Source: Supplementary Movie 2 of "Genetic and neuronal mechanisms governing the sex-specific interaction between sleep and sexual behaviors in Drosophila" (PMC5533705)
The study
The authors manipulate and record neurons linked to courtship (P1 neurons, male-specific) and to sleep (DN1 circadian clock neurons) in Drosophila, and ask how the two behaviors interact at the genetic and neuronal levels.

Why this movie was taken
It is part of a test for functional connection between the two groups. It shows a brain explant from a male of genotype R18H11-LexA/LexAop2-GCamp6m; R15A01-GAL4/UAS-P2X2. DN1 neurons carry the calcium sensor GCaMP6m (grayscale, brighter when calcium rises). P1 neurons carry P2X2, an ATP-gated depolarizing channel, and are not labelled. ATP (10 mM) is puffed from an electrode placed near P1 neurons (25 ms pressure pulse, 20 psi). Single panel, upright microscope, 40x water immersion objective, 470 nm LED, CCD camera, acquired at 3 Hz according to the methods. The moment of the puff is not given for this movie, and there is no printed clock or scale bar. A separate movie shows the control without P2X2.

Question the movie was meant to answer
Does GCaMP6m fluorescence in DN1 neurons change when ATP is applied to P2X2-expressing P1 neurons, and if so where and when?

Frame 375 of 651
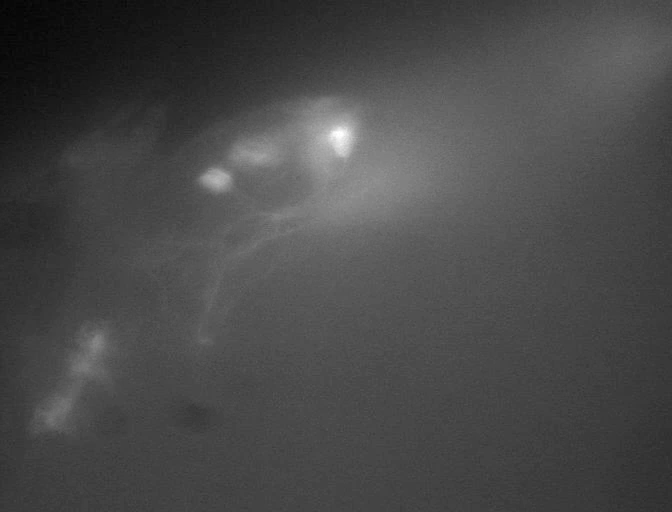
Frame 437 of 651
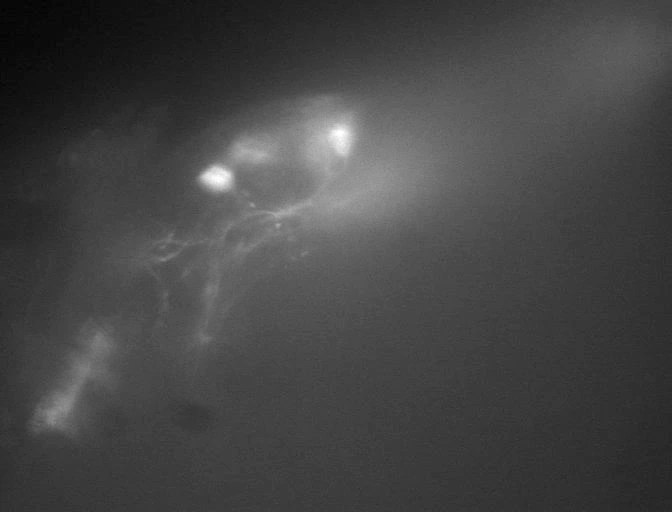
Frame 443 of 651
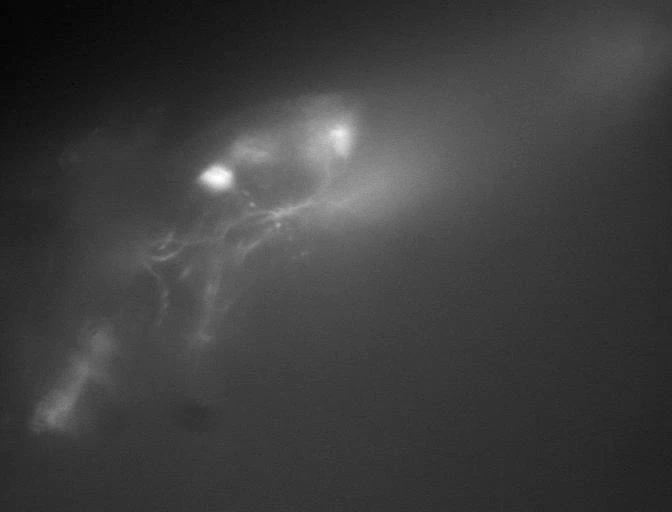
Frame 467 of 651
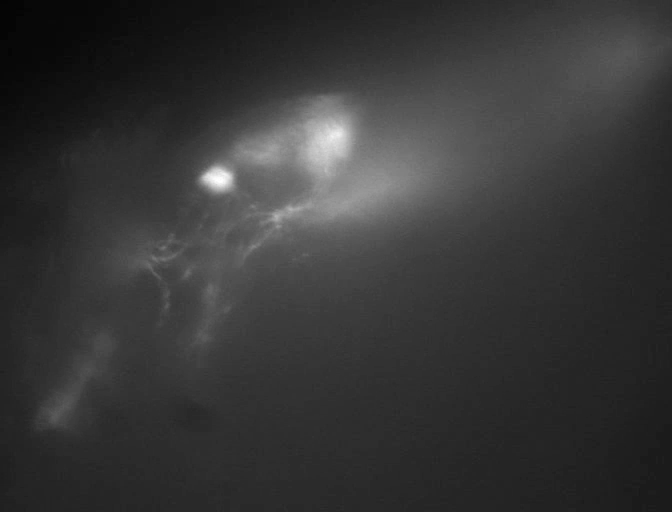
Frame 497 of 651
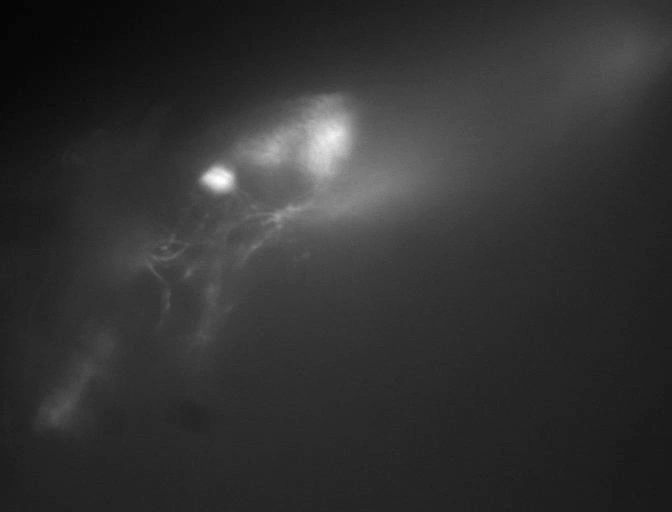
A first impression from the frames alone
Coordinated calcium rise that appears in neurites before somata and overshoots baseline. Frames: by frames 428-446 the branch point, beaded processes and tract brighten while the neighbouring soma group is still dim around one sharp cell. The group fills in only by frames 465-497, when the tract is already fading. Inference: input arriving on the arbor, local voltage-gated entry, or simply faster filling of thin processes. The order suggests a group-wide excitation or rebound reached through the neuropil rather than independent firing of each cell.

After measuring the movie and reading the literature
Clock neurons dim, then brighten in sequence
In one fly brain, sleep-linked clock neurons appear to dim after ATP is puffed near P1 courtship neurons and then brighten again, with fine branches and one cell body brightening about 4-7 seconds before four other cell-body regions; because each movie frame was stretched separately, the dip itself is inferred.

The reader saw DN1 branches brighten before neighbouring cell bodies and then overshoot. In this one brain and one event, neurites do precede four of six soma regions. They match one, and one is earlier. The cause is untested: no neurite was assigned to a soma, and there is no drug, reference dye, raw file or second brain.

The movie needs correction first. Each frame is stretched to its brightest cell; saturated pixels move from the left soma to the right and back. The grey flare at frames 247-440 is thus probably the display turning up as the left soma dims. Background patches scale together and matched-level noise rises 1.46-fold, near the 1.5 expected from gain. Compression makes this moderate evidence.

Referred to far tissue, DN1 fluorescence falls after about frame 240 and then recovers. With local background, four of six soma regions overshoot and two reach only 0.90. The left soma's dimming is not defocus: flux falls below a quarter while its outline holds. The control without P2X2 shows only slow decline.

The order holds without any reference. Branch over right group goes 0.50, 0.78, 0.58, while branch over left soma stays at 0.70-0.62 through the rise. Half-rise frames are 435-445 in the four main neurite regions, 443 in the left soma and 458-467 in four later soma regions, 4-7 s from the branch if 3 Hz. Window size and endpoints do not change this.

Other measurements count against a simple neurite-to-soma story. In the fall, the right and middle groups drop together with the branch (255-259 v 257). The tissue moves 5.5 pixels, most at 441-447, the right group's profile widens, a non-DN1 region also drifts up to 1.13, and the tract is not fading when the group fills. The simplest reading is that cells recover at different times and the visible branches follow the early ones. Spread from neuropil, faster filling, a depth shift or a tissue-wide event are not excluded.

The paper reports responses in cell bodies and projections. Its six-brain average in Fig. 6 shows a bump and a peak and no dip, which argues against the dip being general. The nearest precedent opened is PMC8184744: tachykinin neurons lower calcium in R18H11 DN1p cells by about 60%. What remains new is the dip and staggered rise after P1-line stimulation, which I did not find in print. The next step is the raw recordings of all six brains, with a reference dye and neurites traced to their somata.

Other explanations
1. Neuropil input or local calcium entry spreading to somata (first reader). For: branch, arbor and glow lead 4 of 6 soma regions. Against: left soma keeps pace; mid-left is early; no lead in the fall over right/mid groups. No neurite assigned to a late soma. 20%.
2. Faster filling of thin processes. For: left soma t80 466 v 449-456 in neurites. Against: equal t50; no lead in the fall over the groups; late t20 (442-462) in the late somata. 25% as a major part.
3. Display stretch. Makes the grey flare and part of the apparent tract fading; cannot change within-frame ratios. 5% for the order.
4. Focus or tissue shift. For: 5.5 px motion peaking in the rise, right-group area 731 -> 1992 px, lasting left-arbor change, odd mid-left region. Against: left-soma flux and profile, branch sharpness and window-independent timing, unregistered ratios. 20% as main cause.
5. True background rise instead of dimming. If the left soma were constant, background would rise about 3-fold. Against: matched-level noise and uniform patch scaling, both moderate. 20%. Order in the later rise survives.
6. Tissue-wide event (pH, swelling, ion disturbance). For: dimming in every DN1 structure measured, with tissue shift. Against: absent in one control. 20%.
7. Post-inhibitory rebound. Fits dip then overshoot in 4 of 6 soma regions; DN1 dimming has a precedent. No voltage or drug data. 25%. Compatible with the best explanation.

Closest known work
Nearest opened: PMC8184744. R18H11 DN1p with GCaMP6; P2X2 activation of tachykinin neurons lowers calcium about 60% in all visible cells; no ATP response without P2X2. Same target cells, method and direction of dimming; different input. The passages read give no rebound or compartment order. Left as new: dip then staggered rise after P1-line stimulation, in one brain.
PMC5533705 (opened, source): same experiment; reports excitation, not order or dip.
PMC7609064 (opened): P1>P2X2 raises GCaMP6m in dopamine neurons; different target, no order.
PMC10600009 (opened): post-inhibitory rebound in male song circuits; different neurons.
PMC6363385 (opened): P2X2 mapping of other sleep inputs; passages returned not about DN1.
PMC3236231 (not opened): repeated loss of potassium balance in fly brain, only a lead for rival 6.

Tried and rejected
Display at face value: rejected. Focus as cause of left-soma dimming: rejected by flux and profile; for the right group only weakened. A general neurite-before-soma rule: rejected by the left soma and by the fall. Tracking in a check used misplaced boxes and is not used. Noise-mean slope 1.3 over time was ambiguous; replaced by matched levels. Beads (t50 424) and mid-left soma (402) are probably tissue shift, but mid-left is kept in the count. The pixel t50 map also shows far scatter early, so it was not used alone. In the control, fine contrast falls more than somata (0.54 v 0.79 by the end), so fine contrast can drift without a stimulus.

